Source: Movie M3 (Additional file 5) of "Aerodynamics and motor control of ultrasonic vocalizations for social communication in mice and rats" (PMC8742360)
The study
The authors test which airflow mechanism inside the larynx could make rodent ultrasonic vocalizations (USVs), using excised rat and mouse larynges, CT-based airway reconstructions and flow simulations. Sounds elicited from an excised larynx are called fictive USVs.

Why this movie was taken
In one experiment a small aluminum sphere (0.8 mm diameter for rats) was placed in the ventral pouch, a small cavity rostral to the vocal folds, to fill it. The experiment was repeated on one larynx while filming with a high-speed camera through a stereomicroscope. The larynx (male Sprague Dawley) is mounted on a tube; vocal folds and arytenoids are adducted, and humidified air is driven through with a pressure ramp (for rats, 0 to up to 1.5 kPa and back, at 0.5 or 1.66 kPa/s). Single grayscale view, no fluorescent markers; an opening title card overlays the image. Micromanipulators are used in this setup; the bright rods at the sides may be these, but they are not labeled. The camera is listed at 250 fps for another protocol; frame rate here and playback speed are not stated. No scale bar or clock.

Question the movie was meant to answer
How do the sphere's position and the surrounding tissue behave while air is driven through the larynx?

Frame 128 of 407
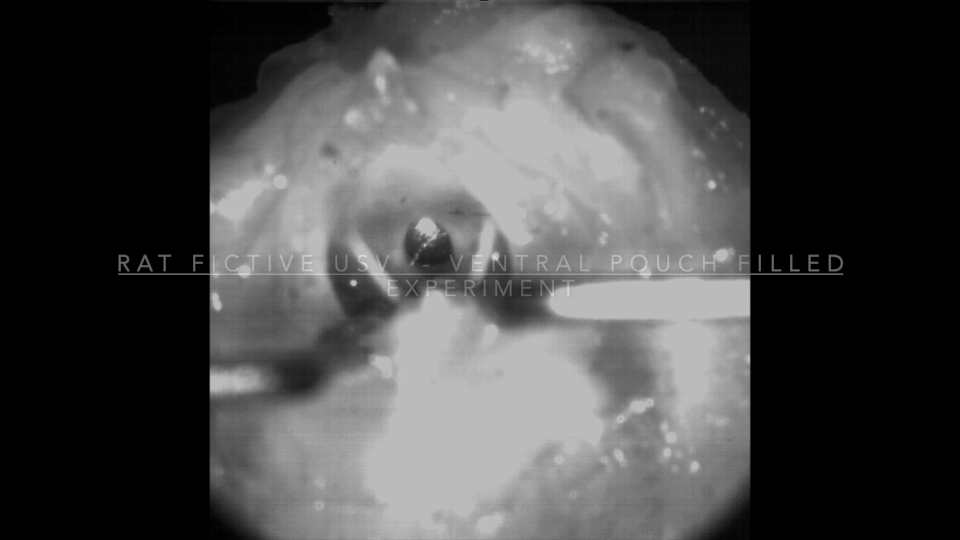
This is an excised rat larynx, apparently viewed from its rostral end, looking down into the airway. In a living rat, the intrinsic laryngeal muscles bring the arytenoids and vocal folds together, and lung pressure drives air through the narrow gap that remains. Other work indicates that rodent USVs are aerodynamic whistles: the glottal jet interacts with laryngeal structures downstream, and the sound does not require the vocal folds to vibrate as they do in audible calls. Here a pressure ramp replaces breathing and imposed adduction replaces muscle. The ventral pouch lies just rostral to the folds, where it could shape the jet and its feedback; filling it tests whether that open cavity is needed for whistling. The title presents the clip as a fictive USV with the pouch filled, but that is the authors' label and not something the tissue shows.

The dark, rounded body with a sharp metallic-looking highlight is most likely the aluminum sphere, seated near the midline and partly framed by soft tissue. The pale bands flanking it may be tissue edges bordering the airway, and the bright mass opposite the pouch is probably arytenoid or dorsal tissue, although glare hides its borders. The glottal gap itself cannot be identified with confidence. The rods entering from both sides probably hold the larynx adducted. Airflow is invisible, so one frame cannot show whether the ramp has begun; this serves as the reference for later movement of sphere or tissue.

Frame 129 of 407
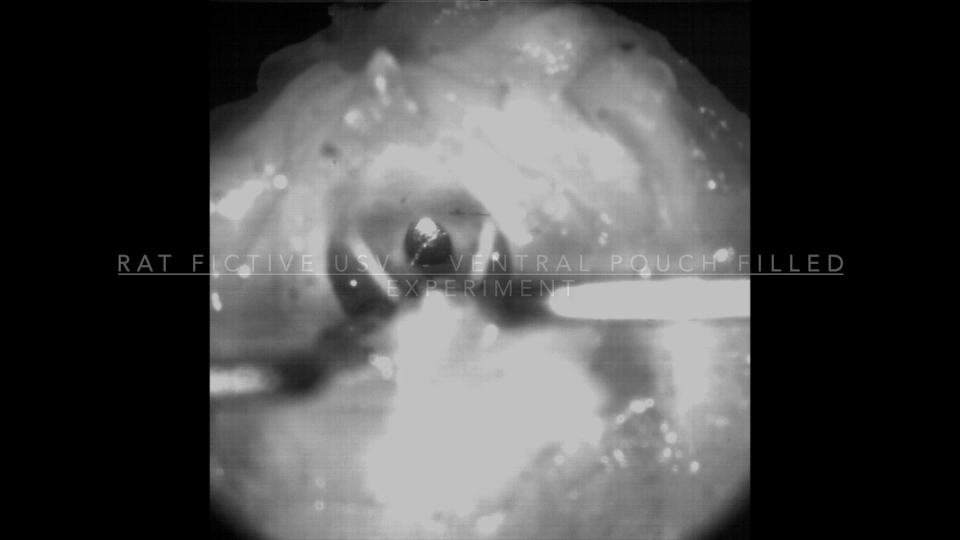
The larynx holds still over this single-frame step: the probable sphere keeps its place near the midline, and the pale bands beside it and the bright tissue opposite keep their outlines. The slight, uniform brightening is the clip fading in from black beneath the title, not a change in the tissue.

This stillness fits a larynx held in fixed adduction, with the sphere lodged against soft tissue, but it says little about airflow. The ramp may not have started, or the pressure may still be too low to displace the sphere or tissue visibly. Nor would whistling have to show itself here, since an aerodynamic whistle needs no large tissue movement. Two neighbouring frames also cannot rule out fast, small vibration of the folds, which are not clearly resolved. A sustained shift of the sphere or the tissue around it in later frames would be better evidence of pressure loading.

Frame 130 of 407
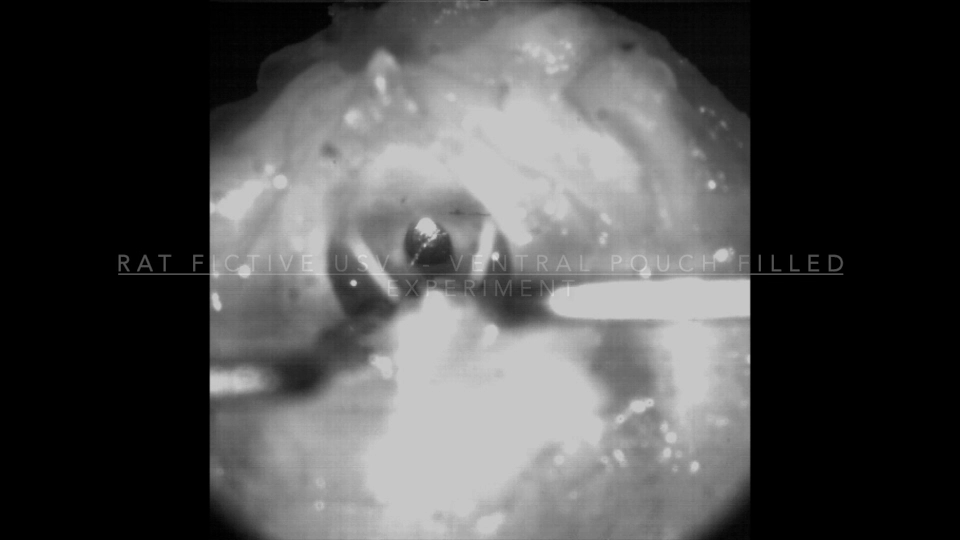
The larynx still shows no response: the probable sphere stays seated near the midline, and the pale bands beside it and the tissue around the nearby rod keep their positions, with only the clip's fade-in brightening the view. This frame probably repeats the previous camera image, however, so it adds little to the evidence that the imposed adduction and the sphere's seating are stable.

Stability matters for the test, because a sphere that shifted would reopen part of the pouch or intrude on the glottal jet. Nothing here shows that the sphere resists airflow, since nothing visible tells us whether air is passing. Low or absent pressure, or a snug fit against moist mucosa, would look the same.

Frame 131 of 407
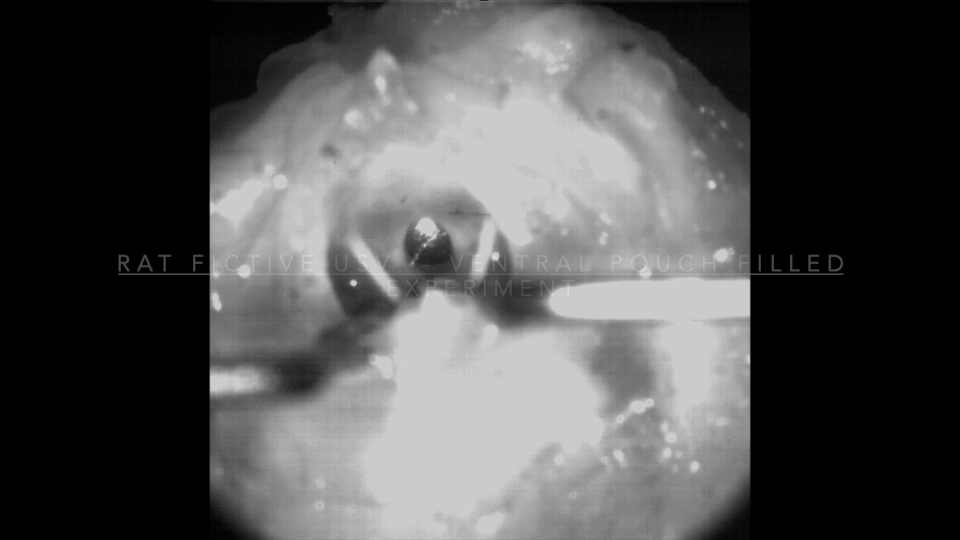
The larynx again shows no visible response: the probable sphere keeps its place near the midline, the pale bands on either side hold their angle and spacing, and the tissue beside the rod does not stretch or slide. The slight overall brightening is still the clip fading in.

The glints on the wet mucosa add one piece of evidence. They would shift if the surface tilted or swelled even slightly, and both those near the rod and the one on the sphere stay put. Between these two frames, then, the airway lining is probably not being pushed outward by rising pressure, and the sphere is not visibly rolling. This still cannot separate a larynx without airflow from one whose pressure changes too little over one frame to deform the tissue, and vibration faster than the frame rate could go unseen.

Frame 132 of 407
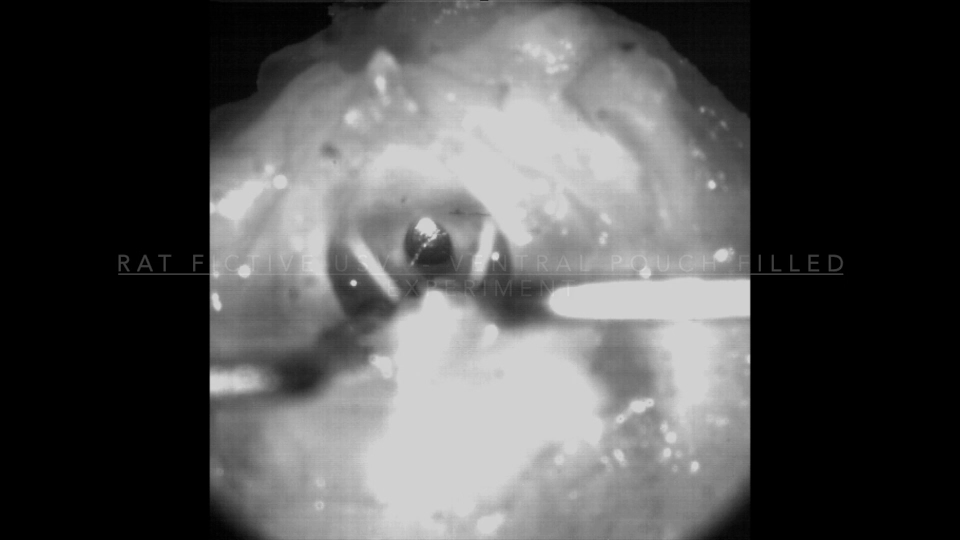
The larynx remains at rest on the scale this view can resolve: the bright tissue opposite the pouch, probably arytenoid, keeps its distance from the sphere, and the pale bands keep their spacing. The apparent growth of that bright tissue is only the clip fading in over an already saturated area.

The unchanged distance is informative because rising pressure below adducted folds would tend to push the arytenoids and folds apart and lift them toward the viewer, unless the rods brace them. No such spreading or lift is visible here, so any pressure load is either absent, nearly constant between these frames, or borne by the clamped cartilages. The sphere likewise shows no sign of leaving its seat. Whether air is flowing or the larynx is whistling remains undecided.

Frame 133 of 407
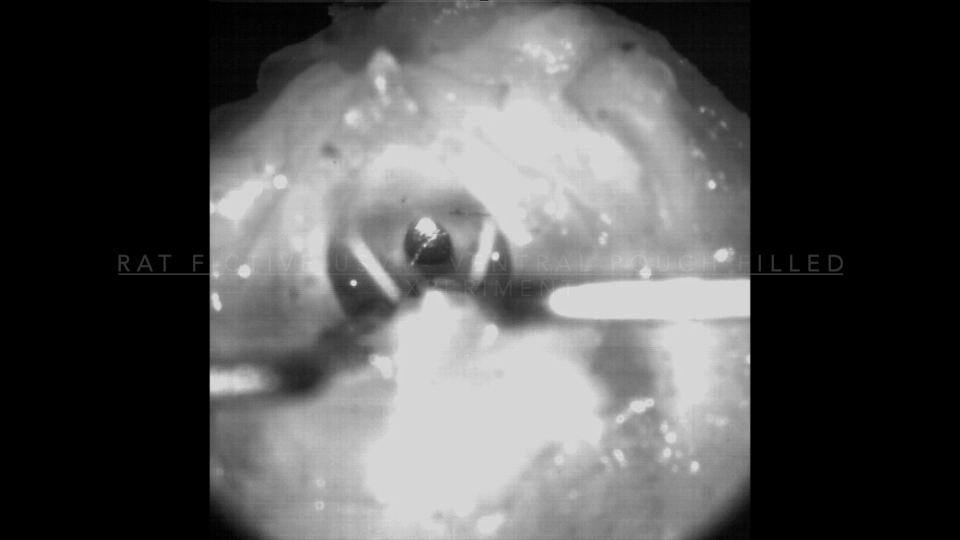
The larynx shows no change over this step, but it could hardly do so, because this frame repeats the previous camera image with only the fade between them. The probable sphere in its seat, the spacing of the pale bands and the mucosa beside the larger rod therefore give no new evidence.

The relation between the rod and the tissue next to it is still worth fixing as a reference, because it will show whether the bracing that probably maintains adduction is being adjusted. If the sphere or tissue moves later while the rods stay fixed, air pressure would become a more likely cause than handling. For now the still frames cover too short and uncertain a time to tell a larynx without airflow from one under a slowly rising ramp, and they cannot show whether filling the pouch affects whistling.

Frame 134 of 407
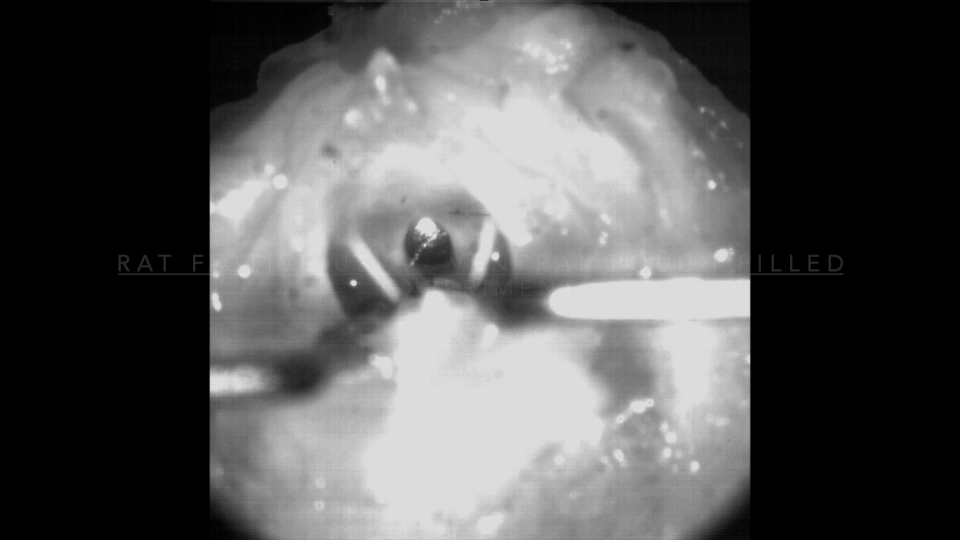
The larynx still shows no visible response: the probable sphere stays seated between the pale bands, and the tissue around the airway keeps its shape while the title continues to fade.

The outer tissue beyond the larger rod, well away from the airway, is equally still, and the small wet glints there keep their pattern. This makes it a useful internal reference. If the whole preparation shifted on its tube, the outer tissue and the sphere would move together, whereas air pressure acting in the airway should move the sphere or the tissue around it relative to that outer tissue. Neither pattern appears here, so the sphere's seating and the imposed posture are unchanged over this step. Whether air is flowing remains undecided.

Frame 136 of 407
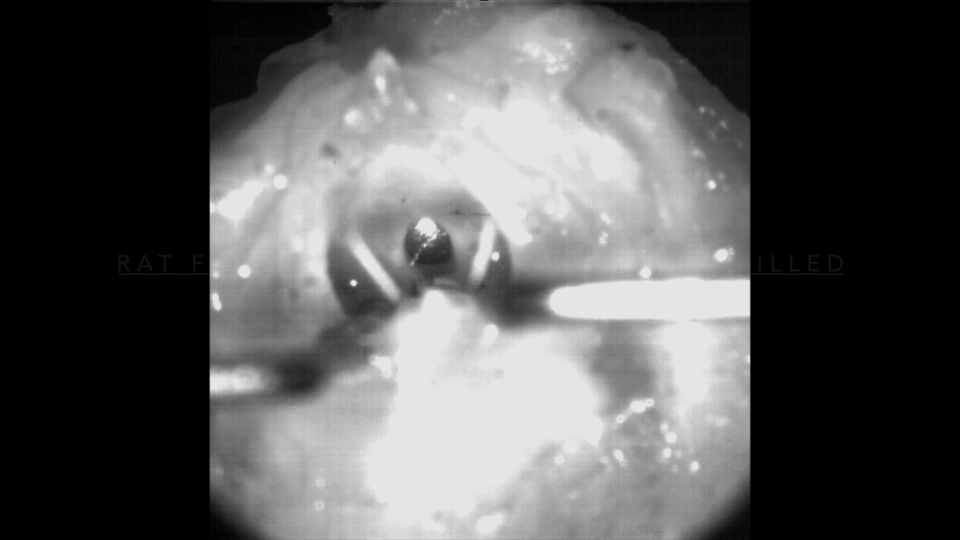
The larynx still shows no visible response over these two frames. The probable sphere keeps its seat, the pale bands hold their angle and spacing, and the small pale ridge between the sphere and the bright tissue opposite neither shifts nor lifts; only the title's fading and the clip's fade-in continue.

That narrow region is worth watching, because the glottal jet probably emerges near it, although the gap itself is not resolved. The two bands lean toward the bright tissue and frame the sphere, so they could be the margins of the pouch entrance. In rats and mice a small alar cartilage stiffens the rostral edge of this entrance [PMC5717665], which could help the pouch keep its shape under airflow; that the bands belong to this rim remains a guess. Their stillness fits a stable entrance around a seated sphere, but equally fits a larynx with no air passing yet.

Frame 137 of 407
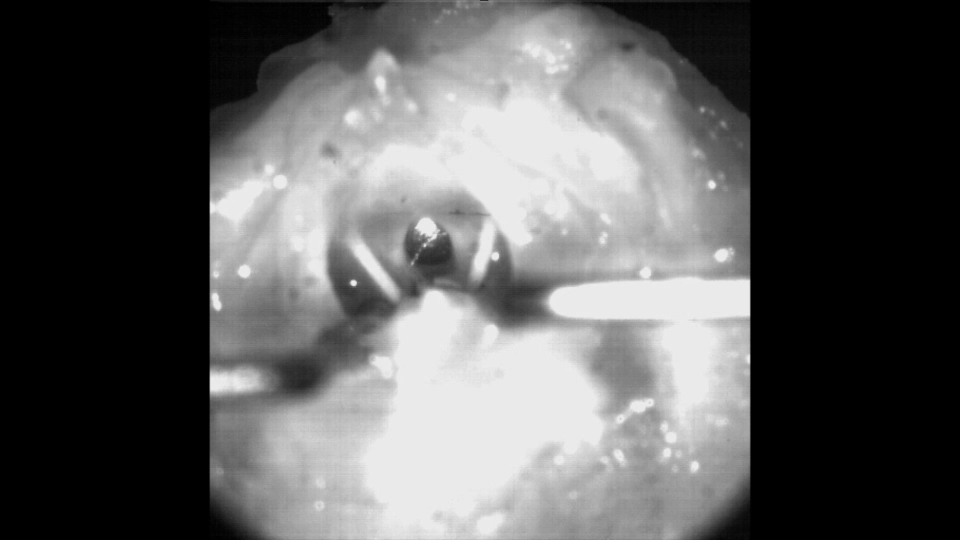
The larynx still shows no clear response: the probable sphere keeps its seat between the pale bands, the ridge facing it keeps its position, and the tissue along the larger rod keeps its contours and wet glints. The fine line of glints across the sphere varies no more than image noise would make it, and the main highlight and outline stay put, so there is no sign that air is rocking the sphere or disturbing its moisture film.

The title has now gone, but the clip is still fading in, so brightening of the mucosa cannot yet be read as a change in surface angle or wetness. For now, the sphere probably still occupies the pouch as before and the imposed adduction is unchanged, with airflow still undecided.

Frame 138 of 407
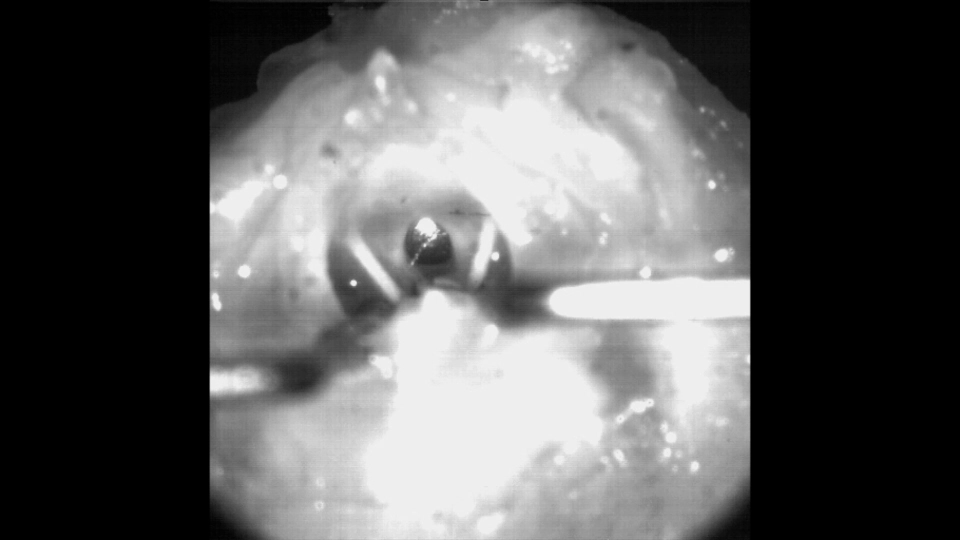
The larynx still shows no visible response: the probable sphere keeps its seat between the pale bands, and the folds and wet glints of the outer tissue above the larger rod hold their pattern. The slight brightening affects everything alike, even the saturated rod, so it is the clip still fading in and says nothing about mucosal wetness or tilt.

The line of glints across the sphere varies slightly in its fine texture but has not shifted along the surface, and the main highlight stays put. That gives no support to rocking or rolling, though small changes in a moisture film could go unnoticed. The sphere therefore probably still occupies the pouch as before, and whether air is flowing remains undecided.

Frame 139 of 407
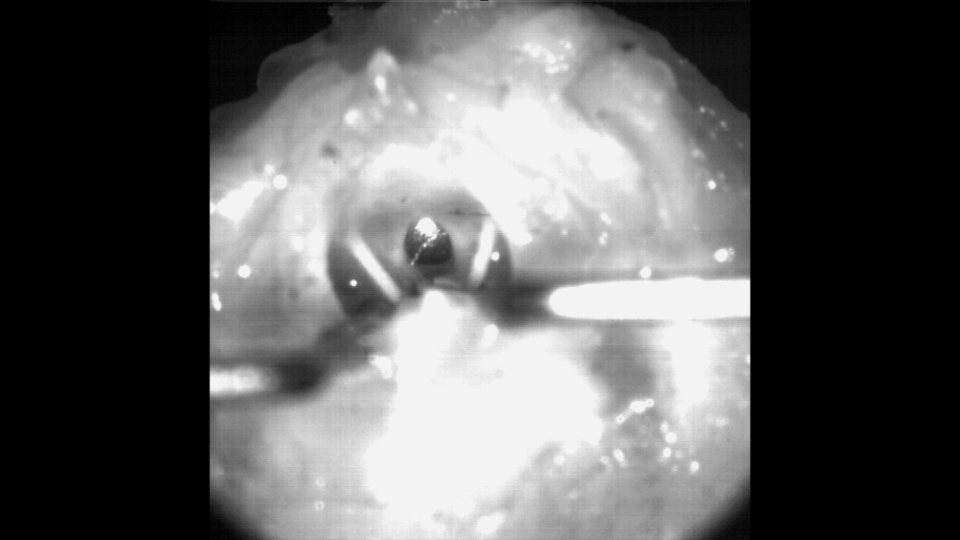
The larynx offers no new evidence at this step, because the frame repeats the previous camera image: the probable sphere between the pale bands, the ridge facing it and the wet glints on both sides of the larger rod are necessarily unchanged. The slight brightening again includes the saturated rod, so it is the clip's fade-in and not a change in tissue tilt or wetness.

Over the distinct images so far, the line of glints across the sphere has kept its course, and its small differences in texture have not grown into a trend. The sphere therefore shows no sign of rocking and probably still occupies the pouch as before. Whether air is passing the folds is still undecided.

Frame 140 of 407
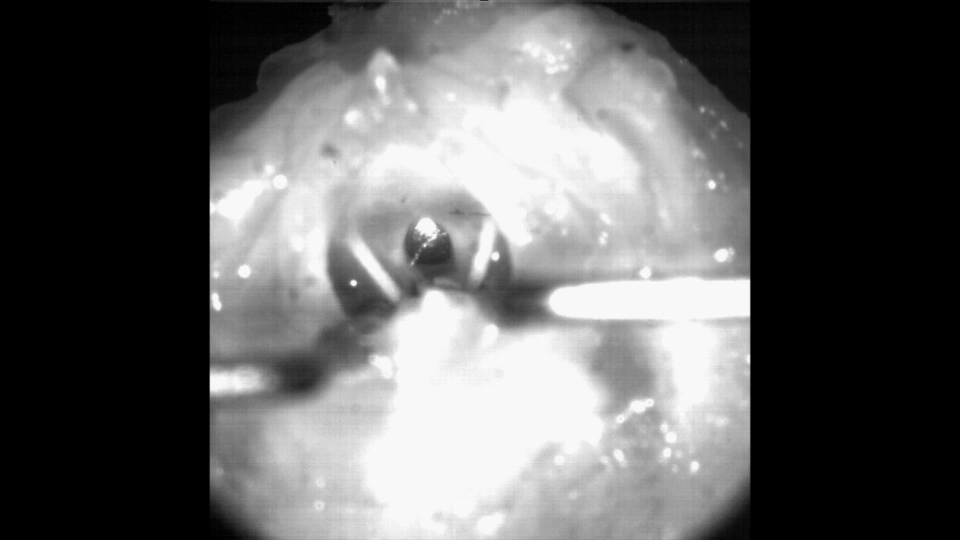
The larynx shows no visible response over this step: the probable sphere keeps its seat between the pale bands, and the tissue around the larger rod keeps its contours and wet glints. The faint brightening again includes the saturated rod, so it belongs to the fade and not to the mucosa.

The dark recesses on the outer side of each pale band also keep their outlines. If they are open spaces beside the pouch entrance, which is a guess, pressure that pushed the bands sideways should narrow or reshape them, and uneven loading should affect one more than the other. Neither happens here, so the tissue framing the sphere is not visibly deflected between these frames. The filled pouch therefore probably keeps its geometry, but a steady load or no airflow would look the same.

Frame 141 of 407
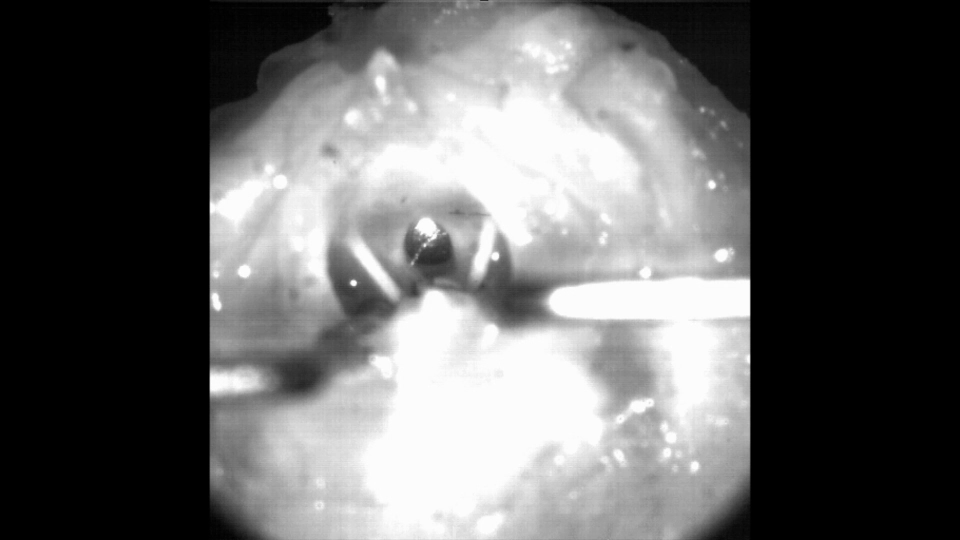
The larynx shows no visible response over this step: the probable sphere keeps its seat between the pale bands, and the wet glints and shaded tissue beside the larger rod keep their shapes and spacing. The slight brightening again includes the saturated rod, so it is still the fade and not a change in the mucosa.

The ridge facing the sphere also keeps its position, but this says nothing about whether air is passing, because the glottal gap is not resolved. Adducted folds can leave a narrow slit, and in the proposed whistle mechanism that slit forms the jet without needing to open and close with each cycle. What the frames support is narrower: the sphere is not being visibly displaced from the pouch.

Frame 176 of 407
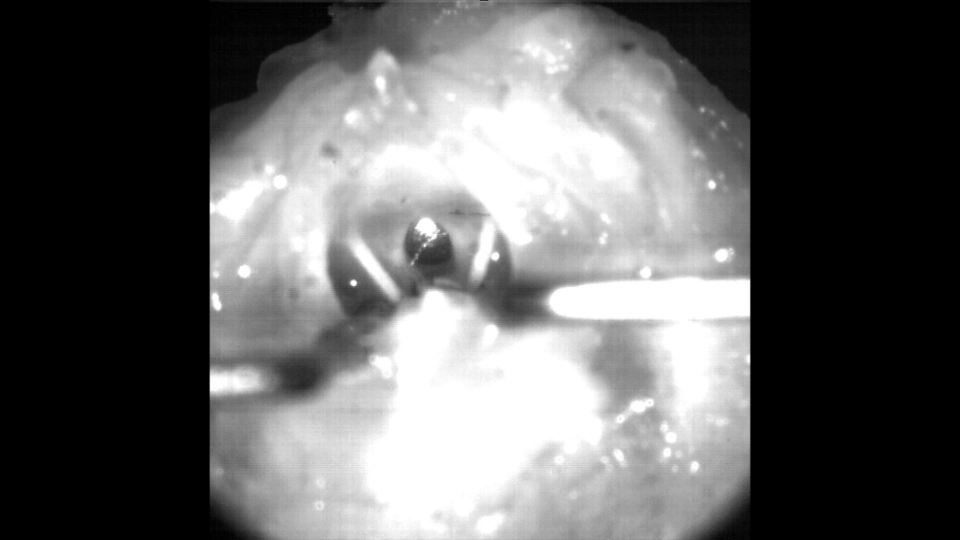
The larynx holds its posture across this much longer interval of 35 frames: the sphere keeps its seat and its highlight, the flanking bands keep their angle and spacing, and the ridge and bright, probably arytenoid, tissue stay the same distance from it. This is stronger evidence than the single-frame steps, because slow creep of the sphere or gradual swelling of the mucosa would have accumulated. If the dark body's width is the sphere's 0.8 mm, any shift is below about 2 µm, and the intervening images show no brief excursion.

How much pressure the tissue may have withstood depends on the unknown playback speed. Every third frame repeats the one before, so the interval holds only about 23 camera images. At an assumed 250 fps they would last about 0.09 s, and an ongoing ramp would add only about 0.05 to 0.15 kPa, perhaps too little to deform braced cartilage and mucosa. If playback is nearer real time, the ramp could have covered much of its range, and the stillness would mean either a firmly lodged sphere or no airflow yet. The frames cannot separate these.

